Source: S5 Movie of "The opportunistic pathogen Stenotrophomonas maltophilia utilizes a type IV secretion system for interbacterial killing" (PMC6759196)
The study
The authors study a chromosomally encoded type IV secretion system of the opportunistic pathogen S. maltophilia K279a. They mix wild-type cells, or a mutant lacking the coupling protein VirD4, with other bacterial species and film them at single-cell level.

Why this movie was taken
It is one of a set pairing S. maltophilia with different Gram-negative species. Here wild-type S. maltophilia is mixed with Pseudomonas aeruginosa (PA14) expressing GFP; a separate movie shows the VirD4 mutant. The cells are pressed between an agar slab and a cover glass. Single panel: phase contrast (grey) merged with GFP fluorescence (green). Green cells are P. aeruginosa; dark cells without green are S. maltophilia, which carries no fluorescent label. Images were taken every 10 min, 21 frames, with the printed clock (hours:minutes) running from 00:00 to 03:20. Scale bar 5 µm.

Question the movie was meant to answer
What happens to individual P. aeruginosa cells, and to the S. maltophilia cells around them, over time when the two species are in contact or apart?

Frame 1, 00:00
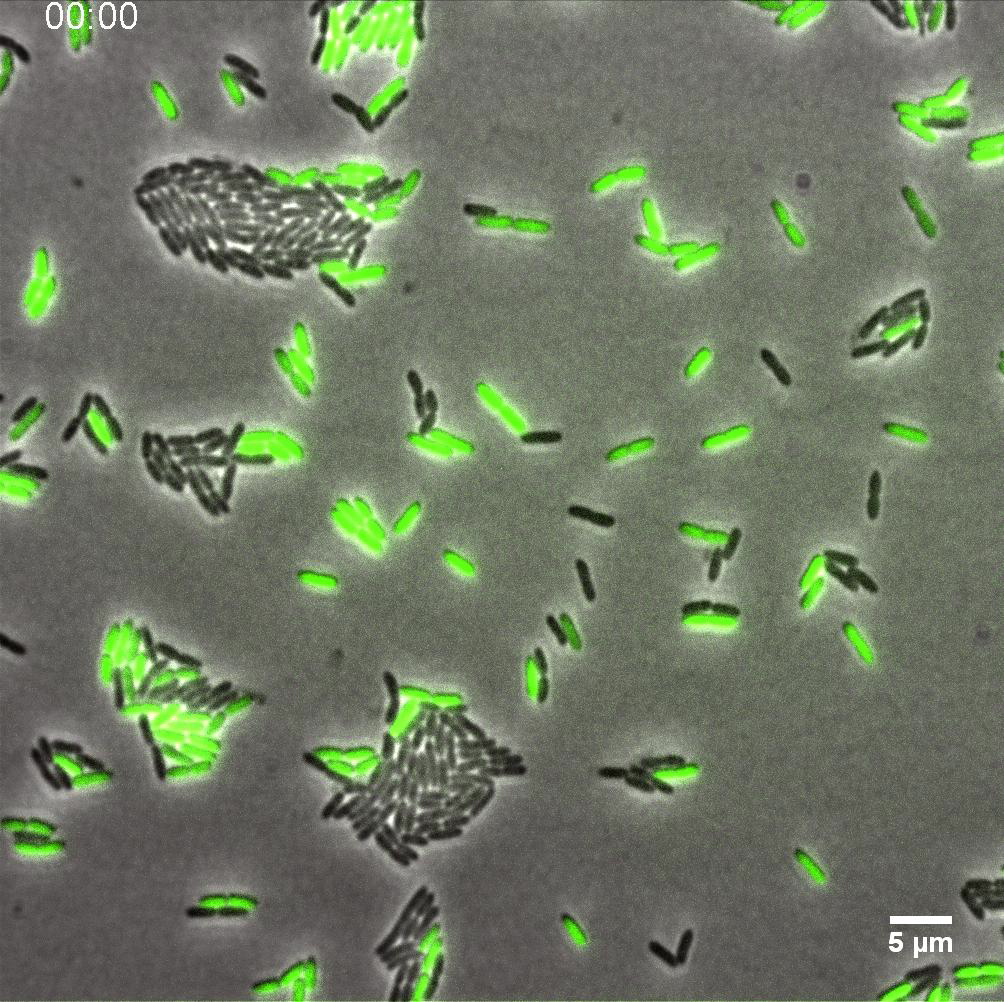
Two Gram-negative rods share a thin layer under agar that holds neighbours together and lets them grow into one another. Wild-type S. maltophilia carries a type IV secretion system, an envelope-spanning machine. In related systems, VirD4 recruits toxic effectors for delivery into a touching cell, where many attack the wall or membranes, while immunity proteins protect siblings. P. aeruginosa is not a passive target: in other work its type VI secretion system stabs neighbours, often in retaliation. The movie therefore asks who kills whom, and whether killing needs contact. Cytoplasmic GFP reports P. aeruginosa integrity, since lysis should release it and the cell should also lose phase density. Unlabelled S. maltophilia can be judged only by phase density and shape.

At this moment both populations look largely intact. P. aeruginosa cells are smooth, GFP-filled rods, and several cells of both species are constricted at mid-cell, as if dividing. GFP varies between cells, including isolated ones, so dimness alone probably reflects expression rather than damage. Contacts already range from one-to-one pairs to P. aeruginosa bordering large S. maltophilia clusters or enclosed by a few cells, while solitary cells and single-species groups provide internal no-contact controls. I see no clear lysis yet, so the outcome of these contacts is still open.

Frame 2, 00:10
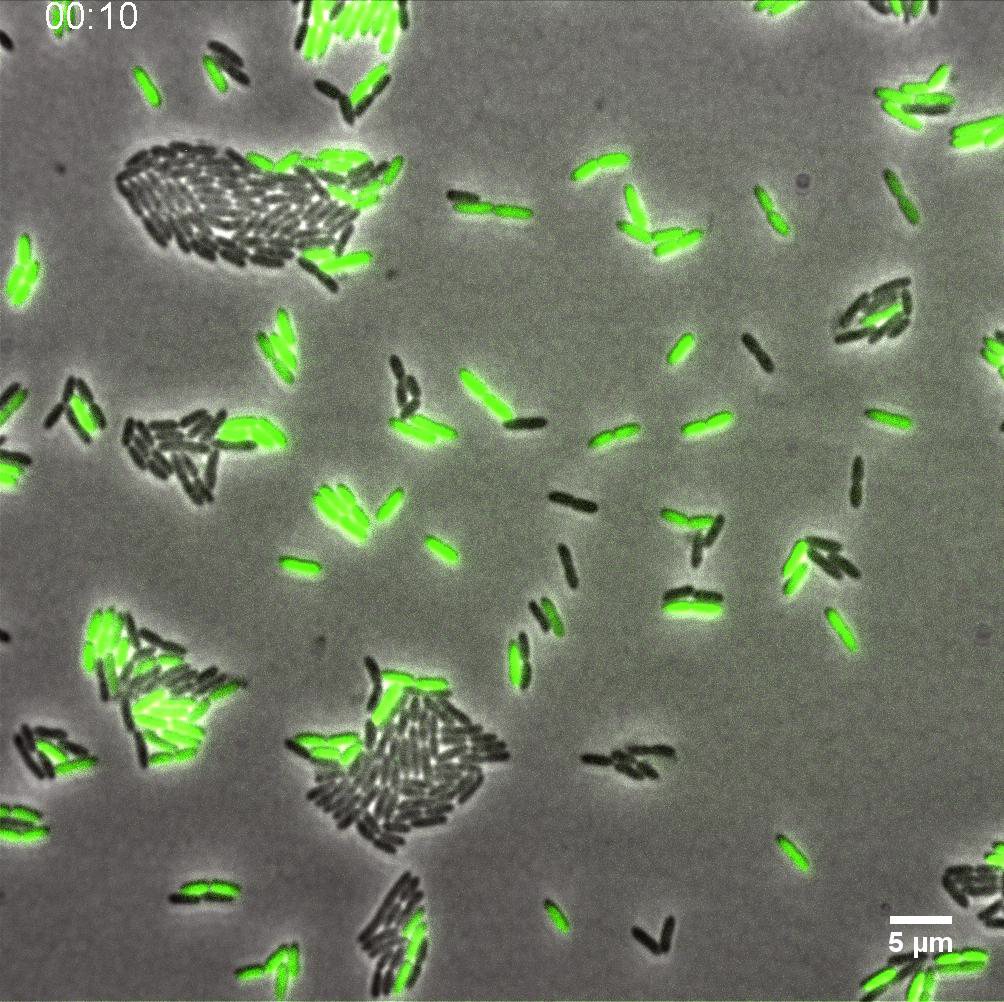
The first P. aeruginosa cells have been lost where they touched S. maltophilia. A GFP-filled rod wedged between rods of a small S. maltophilia group was intact at 00:00. Its GFP and its phase-dense body are now both gone, while the S. maltophilia around it remain dark and rod-shaped. No displaced fluorescent cell lies nearby, so sudden lysis is more likely than detachment or fading GFP. This fits an effector that weakens the wall until turgor bursts the cell, but the steps fell between frames. A second bright P. aeruginosa, lying across the ends of S. maltophilia rods in the dense mixed cluster, has also gone, and its neighbours are already closing the space.

Most touching P. aeruginosa survive, including ones enclosed by S. maltophilia, so contact does not kill at once. The isolated P. aeruginosa I can follow keep their GFP, and some constrict more deeply as they divide. Two losses suggest contact-dependent killing but cannot yet implicate the type IV system.

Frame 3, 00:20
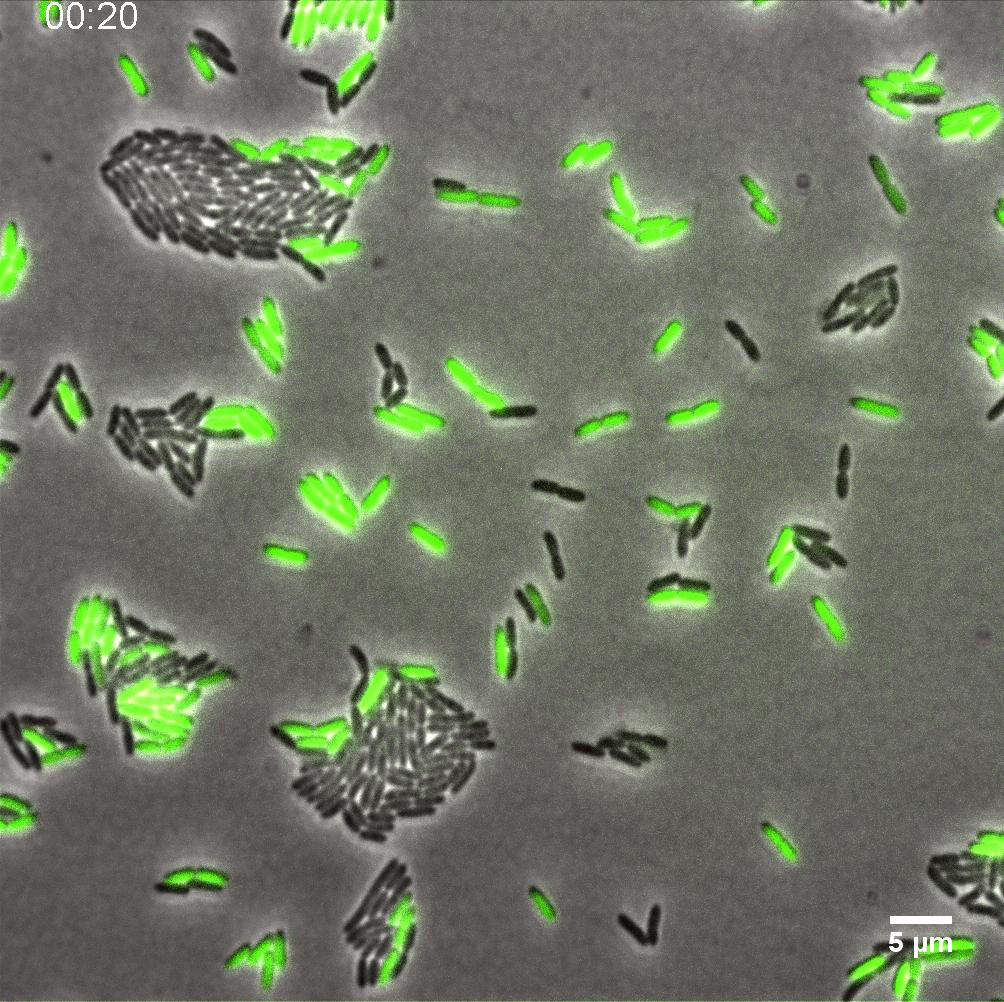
S. maltophilia kills two more touching P. aeruginosa in this interval, and probably a third. The GFP-filled cell enclosed by a compact S. maltophilia group has lost its fluorescence, while the surrounding rods stay dark and intact. At the upper edge of the large lower cluster, one of two end-to-end P. aeruginosa has disappeared, yet its partner keeps its GFP and sharp outline although it also lies against S. maltophilia. At the right end of the large upper cluster, four P. aeruginosa have become three, with one survivor swinging into the freed space. Loss of one cell beside a survivor argues against a diffusible toxin that kills everything nearby. It fits cell-by-cell effector delivery, with each victim failing after its own delay, though P. aeruginosa cells may also differ in susceptibility.

Away from S. maltophilia, P. aeruginosa keeps GFP and proliferates: daughters of two dividing pairs have separated further and buckled or slid alongside each other. The agar environment therefore supports growth, and losses still track with contact. I see no S. maltophilia lysis, so P. aeruginosa retaliation is not evident yet.

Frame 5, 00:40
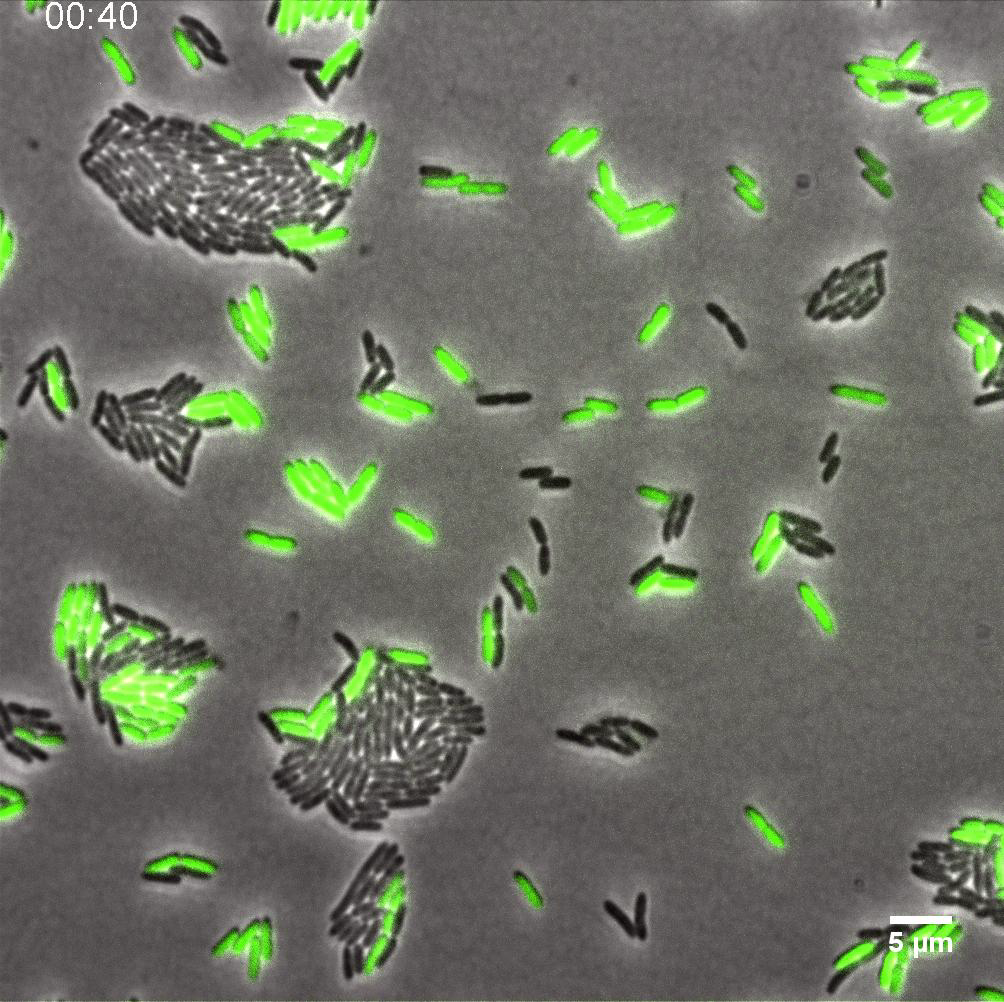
S. maltophilia is killing individual P. aeruginosa it touches, and sister cells now provide a close control. In an end-to-end P. aeruginosa pair, the cell whose tip met an S. maltophilia rod is gone by 00:30, leaving only a faint remnant, while its partner, one cell length away, keeps its GFP and phase density through 00:40. In a V-shaped pair, the sister against S. maltophilia vanishes between 00:30 and 00:40 and the farther one persists. One of two P. aeruginosa within a small S. maltophilia group also disappears by 00:30. A toxin acting only through touch, probably one that breaches the envelope, explains this better than a freely diffusing one. The remnant favours lysis over detachment.

Many contacting P. aeruginosa still survive. Isolated S. maltophilia divide and their daughters slide apart, and I see no lysis of S. maltophilia. A dim, solitary P. aeruginosa also divides, supporting the view that low GFP alone reflects expression rather than damage.

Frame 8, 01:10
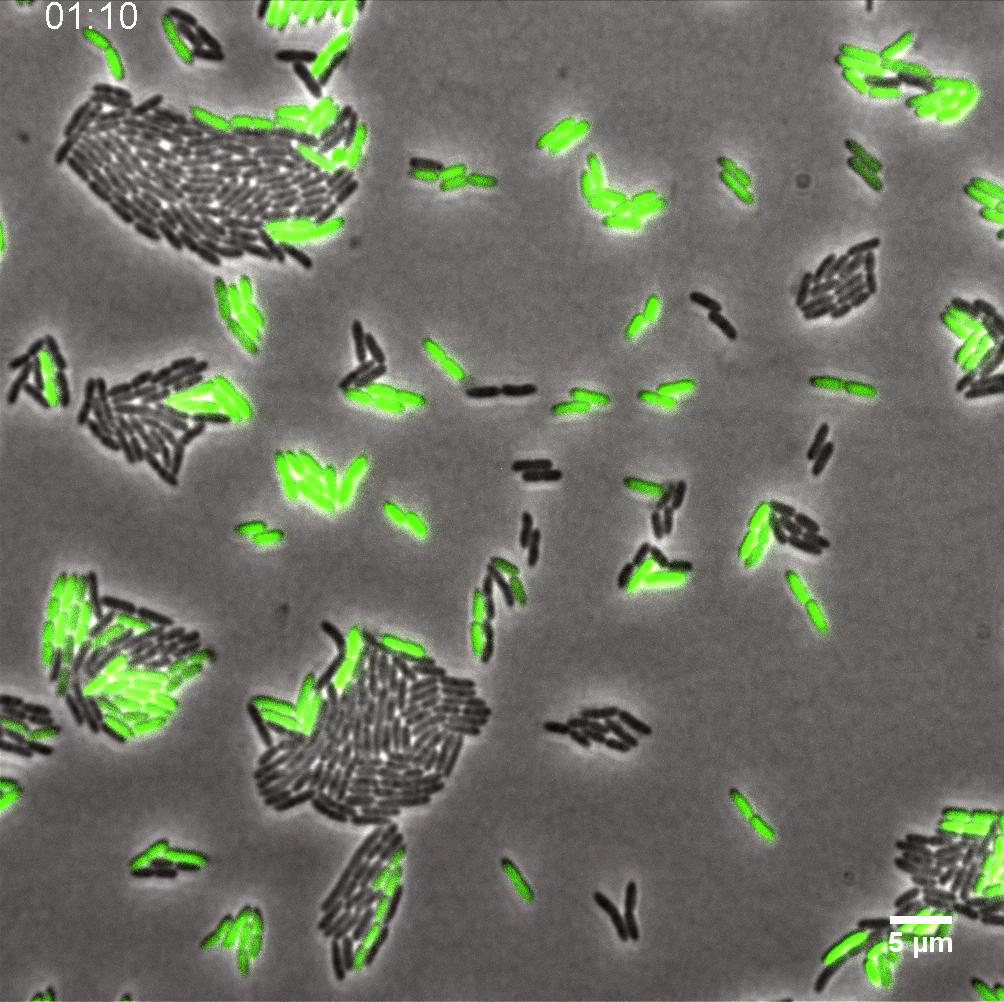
S. maltophilia's attack now shows an intermediate stage: one P. aeruginosa has lost its rod shape without bursting. At the right end of the upper cluster, a rod lying against S. maltophilia, roughly 2.8 µm long and 0.75 µm wide at 00:50, is a GFP-filled sphere about 1.2 µm across by 01:00 and stays round at 01:10. It is wider than the rod was, so a rod tipped on end explains it poorly. A weakened wall around a still-intact membrane fits better, as would follow from a peptidoglycan-attacking effector. S. maltophilia's TfcB, a type IV effector, resembles cell-wall hydrolases (PMC11253643), but the movie does not show which effector acts.

I find no complete loss of a P. aeruginosa here. Most contacting cells keep GFP and shape, and a short chain beside an S. maltophilia rod divides and buckles, so touch permits killing but does not guarantee it.

Both species keep growing, and S. maltophilia clusters close internal gaps without visible lysis. The sister that outlived its end-to-end partner starts to constrict, while the growing S. maltophilia tip has closed to about 0.9 µm from it across the fading remnant.

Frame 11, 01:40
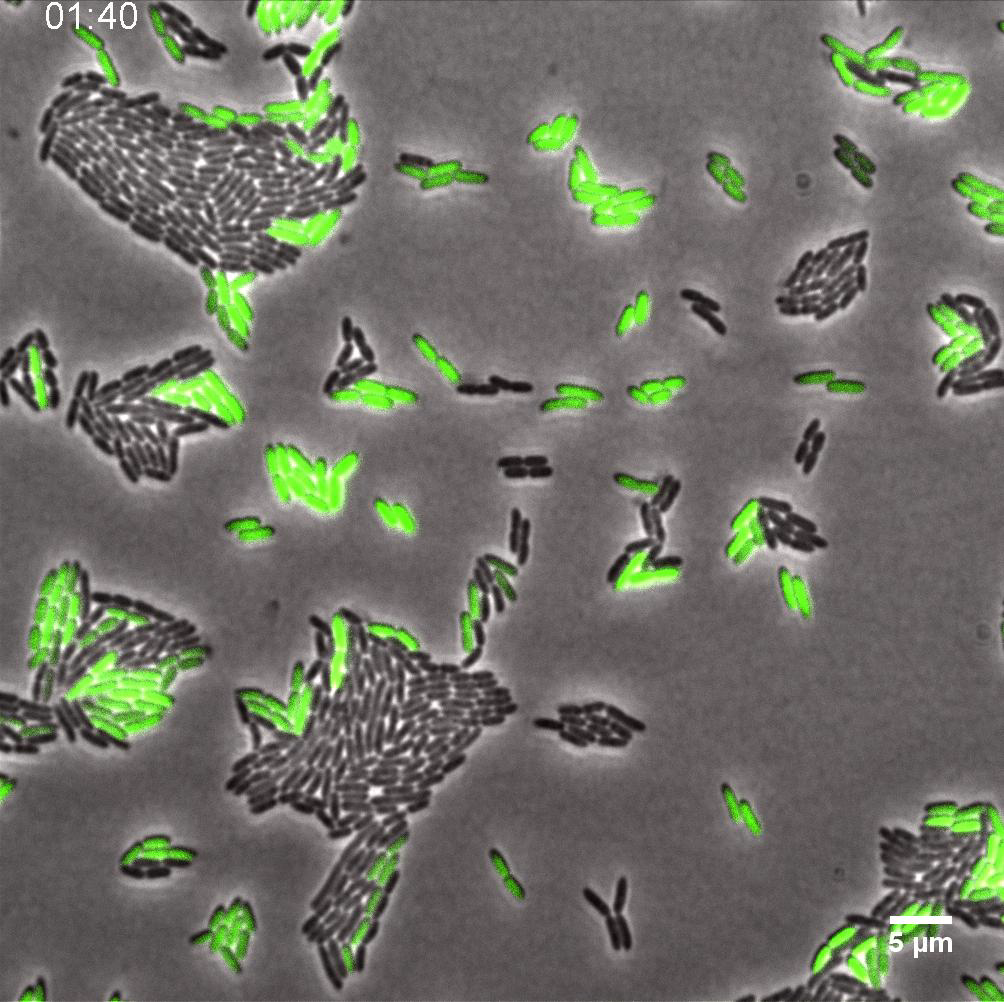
S. maltophilia still removes no P. aeruginosa that I can identify, so the pause in complete losses has lasted another half hour. The injured P. aeruginosa at the upper cluster is nevertheless still there: it remains a bright GFP-filled sphere through 01:30 and is round, though paler, at 01:40. Its membrane has therefore held for at least 40 minutes after the rod shape was lost, which suggests that wall damage and final lysis can be separate steps. Effective delivery may be infrequent, or other survivors may resist or repair the damage.

Growth is creating new fronts between the species. The upper S. maltophilia cluster has expanded onto a previously separate P. aeruginosa group, splaying its cells, while the lower cluster is pressing into its mixed neighbour. The sister that outlived its partner constricts into two cells as the S. maltophilia tip closes to about 0.3 µm, so lasting contact is only now beginning there. Away from contact, both species divide and sister cells slide side by side. GFP dims even in some isolated, growing P. aeruginosa, so bleaching, dilution or reduced expression is likelier than leakage. I see no S. maltophilia lysis.

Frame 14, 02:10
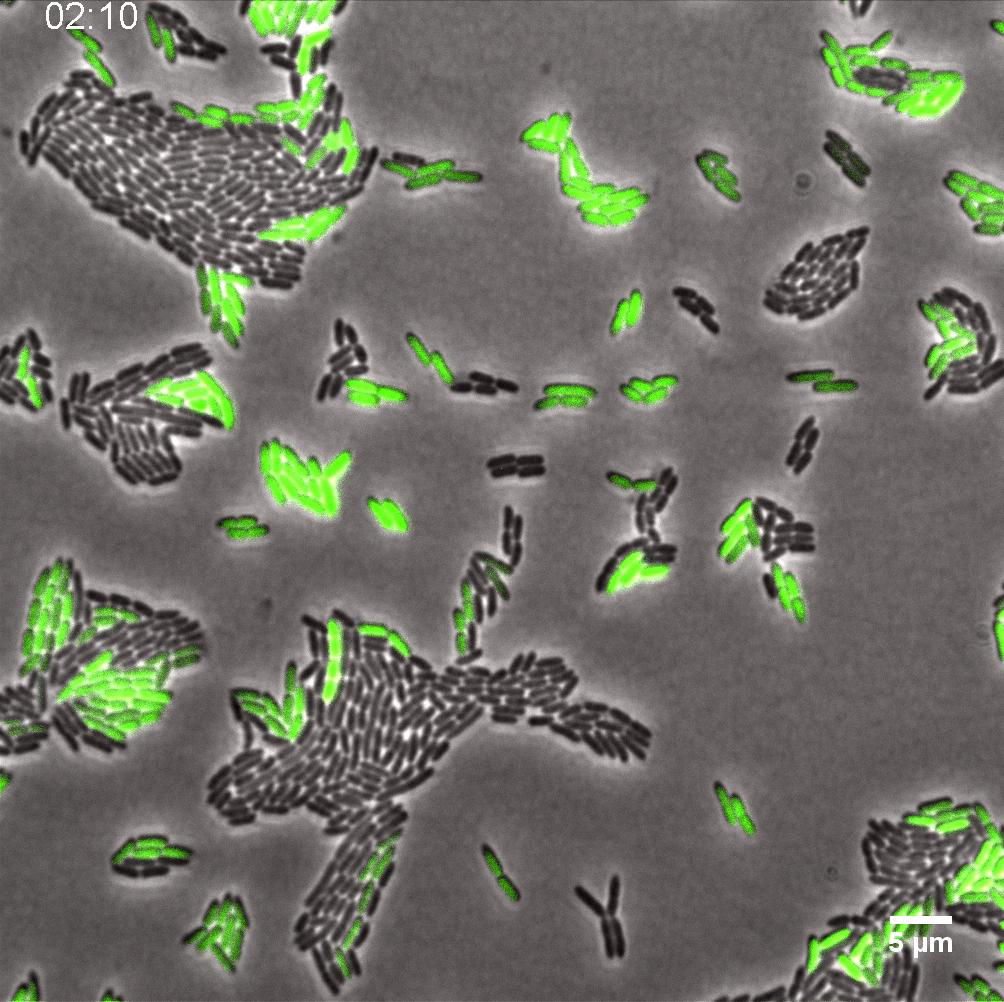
S. maltophilia kills again, the first complete loss since 00:40. In a small mixed group, the P. aeruginosa lying against S. maltophilia keeps its GFP until 01:50 and is missing by 02:00. Its sisters, one cell farther out, persist, and the S. maltophilia rods, still dark and intact, then shift, probably into the freed space. This repeats the early pattern of one contacting cell lost beside survivors.

Other victims are probably injured but not yet dead. The P. aeruginosa sphere at the upper cluster still holds its GFP at 02:10, over an hour after it rounded. Inside the wedge of P. aeruginosa between two S. maltophilia arms, a second rod bordering one arm shortens by 01:50 and is compact and nearly round by 02:10.

Survival in contact remains common. A P. aeruginosa touching an S. maltophilia chain divides into two GFP-filled cells, and the pair now touched by an S. maltophilia tip stays intact. Growth supplies fresh encounters: a spreading S. maltophilia group reaches a previously separate P. aeruginosa pair, still intact. The lower S. maltophilia cluster pushes out an arm and joins its own kind without visible lysis, consistent with sibling immunity.

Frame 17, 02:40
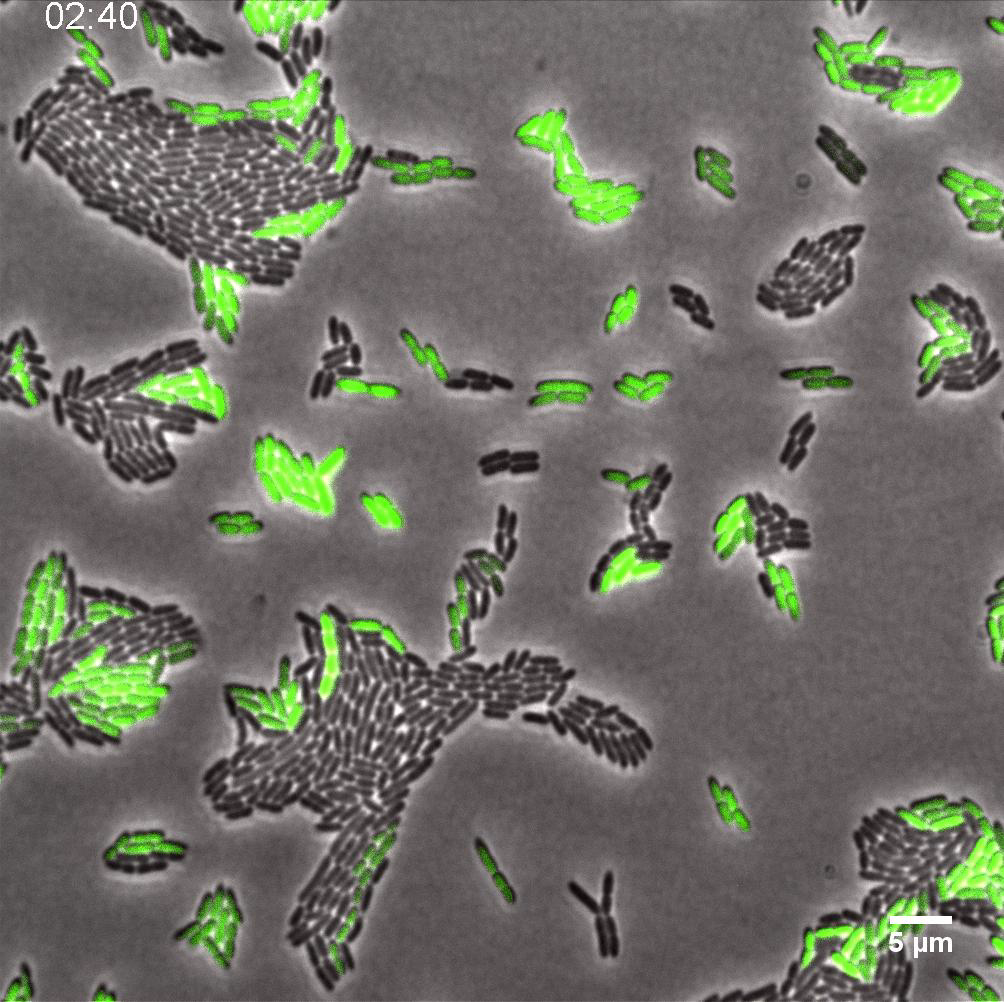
S. maltophilia killing picks up sharply: five P. aeruginosa are lost in 30 minutes, all at the contact front, and three of them had rounded first. The sphere at the right end of the upper cluster, round since 01:00, is gone by 02:20. The rounded cell in the wedge between two S. maltophilia arms is gone by 02:30, leaving a void its neighbours then fill. In the bridge above the upper cluster, two P. aeruginosa lie flanked by S. maltophilia: one is a rod at 02:10, a sphere at 02:20 and gone by 02:30, and the other has gone by 02:40. In the small mixed group another vanishes by 02:30, leaving a faint remnant beside a constricted, GFP-filled pair that still touches S. maltophilia.

Rounding before bursting points to a failing cell wall, probably from a wall-attacking effector, with turgor or later membrane damage finishing the cell. The wait from sphere to loss ranges from about 10 to 80 minutes. These contacts are old ones, so the losses reflect infrequent delivery or delayed failure rather than new encounters.

Isolated P. aeruginosa groups keep their cells and GFP, and S. maltophilia shows no lysis. Both species expand little, so growth has probably slowed, perhaps from limited nutrients or oxygen.

